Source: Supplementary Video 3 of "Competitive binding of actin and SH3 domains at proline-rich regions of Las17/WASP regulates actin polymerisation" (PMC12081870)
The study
The authors use purified proteins, structural modelling and budding yeast to ask how the polyproline region of Las17 acts on actin and how this is controlled in endocytosis.

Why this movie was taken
It is one of three matching TIRF microscopy conditions: actin alone, actin with a Las17 fragment, and actin with the Las17 fragment plus the Arp2/3 complex. This file is the third. There are no cells: purified rabbit muscle actin (0.5 µM in total) is mixed with Alexa488-labelled actin at 4:1 and run into a coated glass chamber after mixing with the other proteins. The only signal, shown in grey, is fluorescent actin; Las17 and Arp2/3 are not labelled. Single field, one panel, 512 by 512 pixels, scale bar 20 µm. No clock is printed, and the frame interval and total duration are not clear from the text. The exact Las17 fragment is not named for this assay.

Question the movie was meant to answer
How does actin assemble over time when both Las17 and Arp2/3 are present, and what do any filaments look like compared with the other two conditions?

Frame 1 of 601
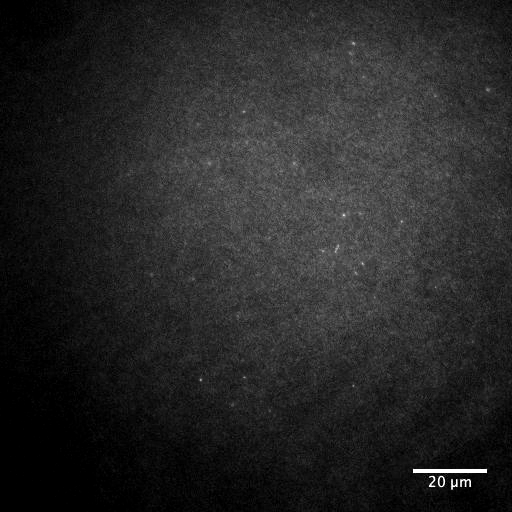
Purified actin here is still almost entirely monomeric: the frame shows a diffuse haze of labelled actin in solution, roughly twenty small puncta, and one short rod about 2 µm long that is probably already a filament. Monomers add readily to an existing filament, but starting one is hard because actin dimers and trimers fall apart quickly. From other work, 0.5 µM lies above the critical concentration of the barbed end and near that of the pointed end, so any filaments should grow mainly from their barbed ends, and few should arise spontaneously.

The two unlabelled partners attack that nucleation barrier. The Arp2/3 complex, once activated by a WASP-family protein, typically starts a daughter filament at about 70° from the side of a mother filament. In yeast, Las17 activates Arp2/3 at endocytic sites, and its polyproline region can also bind actin and nucleate filaments without Arp2/3. The movie probes what the two produce together: how many filaments, how fast, and whether they are branched.

No branch is resolved yet. The puncta could be new nuclei, very short filaments or actin aggregates stuck to the glass; only growth will tell them apart. The rod suggests that some assembly began before recording, or that a preformed filament was carried in.

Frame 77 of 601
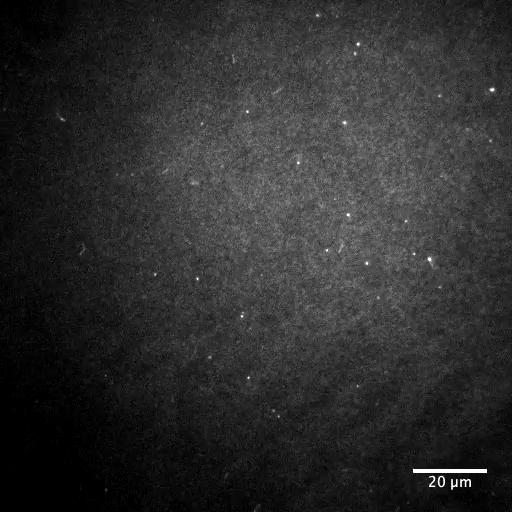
Nucleation is now producing filaments, but slowly: several faint rods about 2-3 µm long have appeared at scattered sites where there was little or no signal before, while most actin remains a monomeric haze. A weak punctum far from the central rod has become a short filament with a bright spot at one end, and a newly arrived bright spot now carries a short tail. At least some puncta therefore seem to be sites where filaments start or are held, though a filament could also have landed there from solution.

Most puncta have stayed compact while brightening. They may be small actin clusters, perhaps gathered by Las17, or simply aggregates on the glass; sharper focus probably adds to their brightness. The original rod has lengthened from about 2.3 to 3.6 µm, with the gain at one end only, so elongation is slow, as expected with so little free actin.

No daughter filament is clearly resolved. Arp2/3 needs mother filaments to branch from, and these are still few and short.

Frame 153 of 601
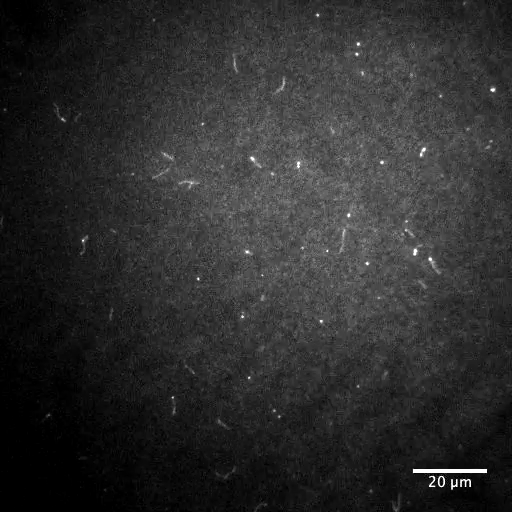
Nucleation and elongation are now both clearly under way: roughly twenty-five filaments are visible, against about ten before, and the older ones have lengthened. The central rod has grown from about 3.6 to 6.4 µm, roughly twice its earlier gain, and again only at one end. The monomer haze shows no obvious depletion, so growth can continue.

Some bright spots prove to be filament-bearing. One landed near the centre, then extended a tail that reached about 3 µm, and the spot seen earlier with a short tail now carries about 4 µm. The spot stays at one end, so it is probably an actin cluster that seeds or anchors the filament; whether it contains Las17 or Arp2/3 cannot be told. Other puncta remain inert or vanish, as aggregates or loosely held oligomers would.

The first probable Arp2/3 branch has also appeared. A short spur projects from one side only of a filament left of centre that was single earlier in the interval, which fits a daughter filament better than two filaments crossing. Most filaments are still single and unbranched.

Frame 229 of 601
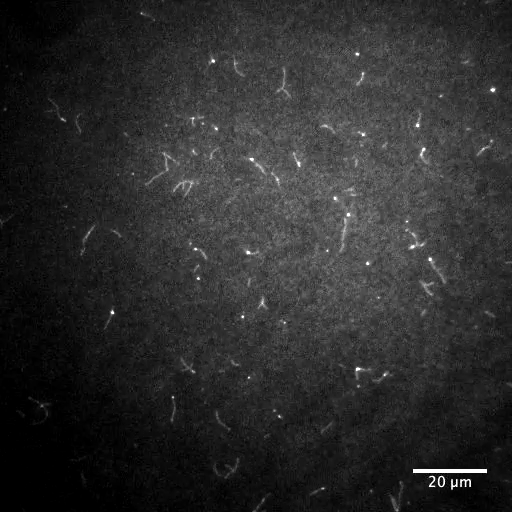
Branching has joined de novo nucleation. A curved single filament near the top sprouts a side arm partway through the interval and becomes a Y, and the spur left of centre has lengthened and gained a second, shorter prong on the same side of the mother filament, forming a small comb. The two prongs open at about 80° and 60° to the mother, near the roughly 70° of Arp2/3. That makes crossing filaments a poor explanation and Las17-activated Arp2/3 the likely one, although neither protein is visible. A short rod below centre has likewise become a three-armed star. New single filaments also keep appearing, roughly doubling the total.

The central filament has lengthened from about 6 to 9-10 µm almost entirely at one end, while the other stayed put, so the advancing end is probably the barbed end.

It grew up to a bright spot that was already there, and elsewhere a spot joined the end of an existing filament. My earlier reading of end spots as seeds or anchors therefore cannot be general: some are clusters that filaments meet or capture. The monomer haze persists, so assembly is not yet visibly limited by actin supply.

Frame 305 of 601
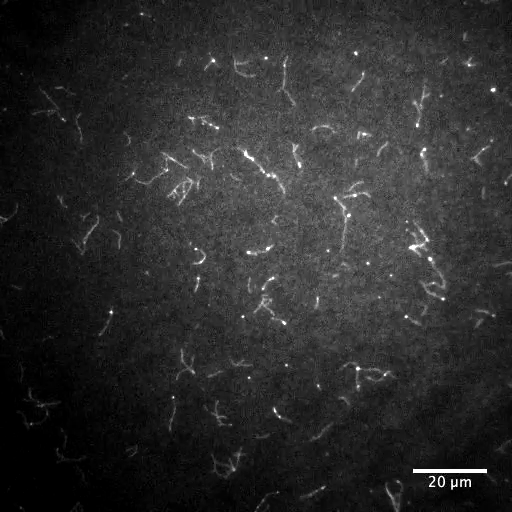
Branching is now multiplying filament ends across the field. The comb left of centre has become a ladder-like cluster, the small star below centre a larger tree, and several formerly single filaments, including a second curved one near the top, carry side arms. Each Arp2/3 daughter adds a growing barbed end and more side for branching, so the reaction probably feeds itself. Branch proximity favours Arp2/3, but Las17-nucleated filaments landing nearby could add to the clusters.

Some bright spots do act as origins: one just above the long filament right of centre extended a new filament until it met that filament, whose opposite end barely moved. Other spots have gained tails or remain inert.

A pair of short filaments near the centre came together when the tip of one grew until it touched the spot-bearing end of the other. Late in the interval a bright stub at the free end of the first swung abruptly into line with it, so the thick, bright stretch there is probably a filament or bundle tethered at one end, rather than new growth. Continued growth and persistent haze show that monomer remains available.

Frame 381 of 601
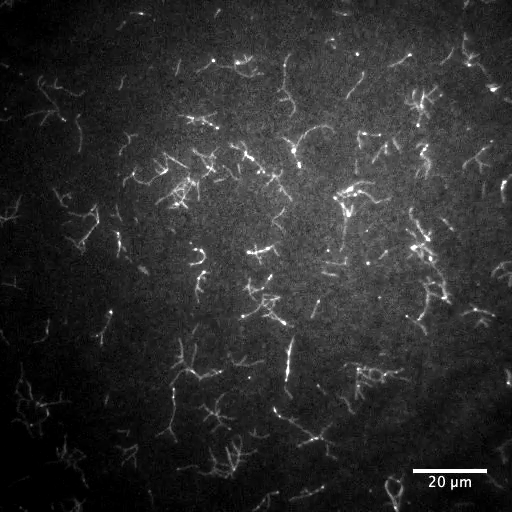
Branching now dominates assembly, and most new polymer is being added close to existing filaments. The forked filament at upper right has become a starburst of short arms, and the cluster left of centre has thickened. Below centre, a filament about 8 µm long sprouted arms and became a star, and the tip of a shorter neighbour met one of those arms, so two separate structures were joined by growth. This clustering fits Arp2/3 using the sides of filaments it has already made, with Las17 as the likely activator.

The free end of the long stem right of centre has not moved since recording began, so it is probably a pointed end, or is blocked. An arm of the same tree gained 6-7 µm, but it comes from a separate filament that the stem has since met.

Not all polymer grows in place. Below centre, a short swinging piece of filament appeared, and soon afterwards a bright filament over 10 µm long came down abruptly in line with it. It was probably a bundle held first by one thin end, and it now has one short side arm. Another filament arrived at right, held by a bright spot while its free part dimmed and brightened by turns.

A few filaments, such as the hooked one left of centre, changed little. The haze persists, so monomer is not visibly exhausted.

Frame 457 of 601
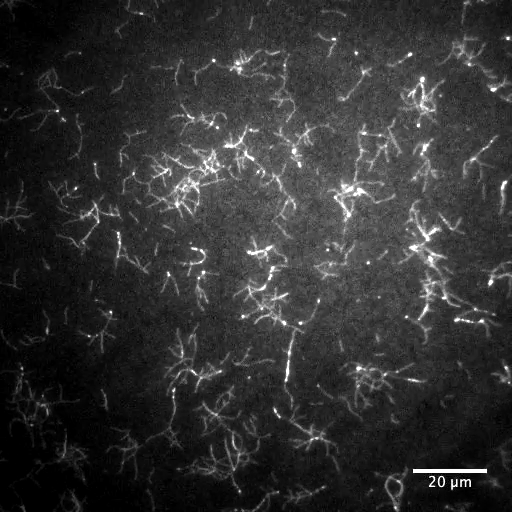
Branching keeps feeding on itself, and the separate trees now overlap. The ladder-like cluster left of centre has spread into its neighbours as a dense mesh, and the forked structure below centre has become a many-armed star. Because each Arp2/3 daughter can itself act as a mother filament, new polymer concentrates around existing branches. Contacts between trees look like filaments growing across gaps, but crossing alone need not mean cross-linking.

Older filaments can still be branched: the curved one at upper centre carried no arms along its arc at first, then gained several near its bright-spot end. Even the hooked filament I called nearly unchanged now has a spur. In contrast, the bright filament that landed below centre has lengthened slightly but still carries only its one short side arm. Bundling could be masking its sides, or Las17-activated Arp2/3 may simply have bound there rarely.

The haze shows no clear drop, so monomer supply does not visibly limit growth yet.

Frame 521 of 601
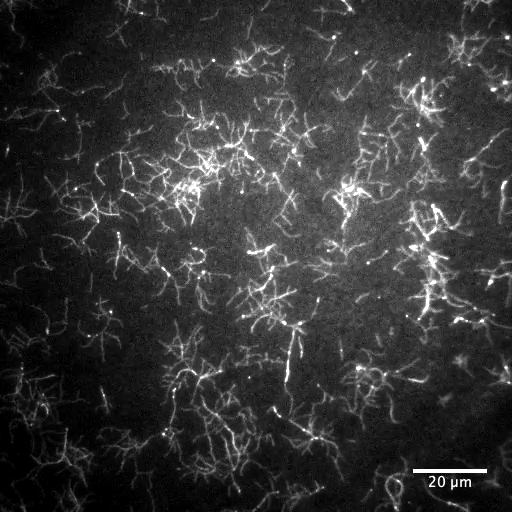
Branching is now filling in the trees and fusing them. Arms from the mesh left of centre meet those of its neighbours, so a nearly continuous network spans much of the field's upper half. Independent starts have not stopped: a couple of dozen short separate filaments appeared, mostly in the outer field, about as often as before. Junctions, however, increased by half or more over the same interval, so polymer sides, used by Arp2/3 with Las17 as the likely activator, now yield far more new ends than free solution does.

Filaments that were sparsely armed show how this happens. The thin stem above the compact cluster right of centre grew several roughly parallel arms along one side, and a chain of thin filaments near the top sprouted rows of prongs. Repeated arms leaning the same way fit Arp2/3's fixed branch angle, set by mother-filament polarity, better than random landing.

The landed filament below centre still has only its short side arm. A bright rod lies beside its upper part without a clear join, and most of its length remains bare. Another bright rod joined the right-hand tree within a few frames, probably captured from solution.

Arms keep lengthening and haze persists, so usable monomer remains.

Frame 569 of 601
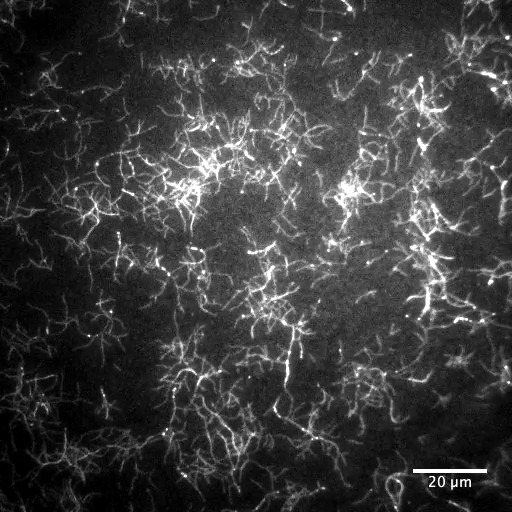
Arms growing out of neighbouring trees are now closing the gaps between them, while branching continues to thicken the interiors. Below the middle-left cluster, an arm growing down and an arm growing up from the tree beneath each added about 2-3 µm and met, so this gap closed from both sides. On the right, the small tree between two larger ones filled in and now overlaps both. The nearby compact tree brightened into a core where filaments can no longer be counted, consistent with repeated Arp2/3 branching in a polymer-rich spot, though overlap and bundling would add to the signal.

Bare filaments are still being recruited as mothers: a short, isolated rod at lower left sprouted several arms and became a small star, so Las17 and Arp2/3 activity has probably not run out. The landed filament below centre became linked to the rod beside its upper end, and a branched neighbour grew across to touch its shaft; its lower half remains bare.

A bright rod abruptly joined the upper-right tree, with its free end swinging, again suggesting capture from solution. A couple of dozen short separate filaments also appeared, mostly in the outer field, yet the central gap stays nearly empty despite persistent haze.

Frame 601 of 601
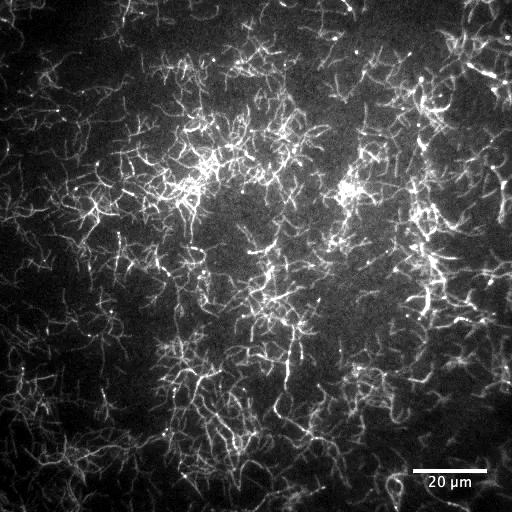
Branching is still thickening the trees and joining them as recording ends, with no clear plateau. Right of centre, the compact core extended downward until its arms met the small tree below, and the loop-shaped tree beside it filled in. Above that loop, a thick curved arm lengthened by a few micrometres, so some barbed ends are still adding monomer, although 0.5 µM actin must eventually limit growth.

Not every change is gain: parts of a few thin, curved arms, including one linking the right-hand tree to its lower neighbour, are fainter or gone. They may have swung out of the evanescent field, detached or broken; depolymerisation is harder to invoke while nearby arms grow.

Polymer remains uneven, with dense trees around a sparse central gap. The landed filament's upper half now carries or touches several arms, while its lower half is still bare. That pattern fits nucleation largely on existing filaments by Arp2/3, probably activated by Las17. In the matching movie with Las17 but no Arp2/3, filaments instead grow long and mostly smooth-sided and cross one another, so the dense, short-armed trees probably depend on the added Arp2/3.

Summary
Actin assembly here passes from slow spontaneous or Las17-assisted nucleation to self-reinforcing branching. No clock is printed, so times are frame numbers. At frame 1 nearly all the actin is monomer, with puncta and one short rod. That rod grows at one end only, probably its barbed end, reaching 9-10 µm by 229. By 153 roughly twenty-five mostly single filaments have formed, and the first probable side arm has appeared at about 137. A Y, a comb and a three-armed star follow by 229, and ladders and starbursts by 305-381. Each branch adds a growing end and new polymer from which Arp2/3, probably activated by Las17, can start more. Trees therefore thicken and meet, forming a nearly continuous network across much of the upper field by 521, while the central gap stays sparse. Separate filaments keep appearing, some visibly landing from solution, but branch junctions come to far outnumber them. At 601 branching continues without a clear plateau, although a few thin arms fade. Monomer haze persists, so supply has not visibly run out.

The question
With Las17 and Arp2/3 both present, actin assembles after a slow start into dense, branched trees that fuse into a network. The matching movies look different. Actin alone gives only about three filaments by frame 301, which later grow long and mostly smooth. Las17 alone gives about ten by 301, which lengthen to tens of micrometres and cross, without the one-sided combs or short-armed starbursts seen here. Adding Arp2/3 therefore probably turns a few long filaments into many short, branched ones. Arp2/3 is unlabelled, but a dozen clear junctions opened at about 60-90° (mother polarity was often unknown, and the junctions were hand-picked), which fits Arp2/3 without proving it. Each condition is a single movie, imaging quality differs and frame intervals are not given, so absolute rates and the size of Las17's own effect remain uncertain. No movie shows Arp2/3 without Las17.

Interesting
First, the bright filament that landed at about frame 335 gained a short side arm by 381 and more contacts on its upper half later, but its lower half stayed bare to 601 while neighbours branched. Bundling might hide its sides, or older ADP-actin might bind Arp2/3 poorly. The uneven branching is clear, the cause is not. Preformed single filaments and bundles of known age, marked with a second dye, would test this.

Second, bright spots differ in behaviour. Some extend filaments, some are met by growing filaments, and others stay inert. The actin-alone movie also has many lasting spots, one of them at the fixed end of a growing filament, so neither Las17 nor Arp2/3 is needed to make them. Las17 might still add to some; labelled Las17 and Arp2/3 would tell.

Third, a loop near the lower edge forms when two filaments diverging from one base bend together by about 355, and it keeps its size to 601 while arms grow from it. It may be held by branches, surface contacts or cross-linking by multivalent Las17, or merely be overlapping arms. Confidence is low. Electron microscopy and Las17 mutants with fewer actin-binding sites could separate these.

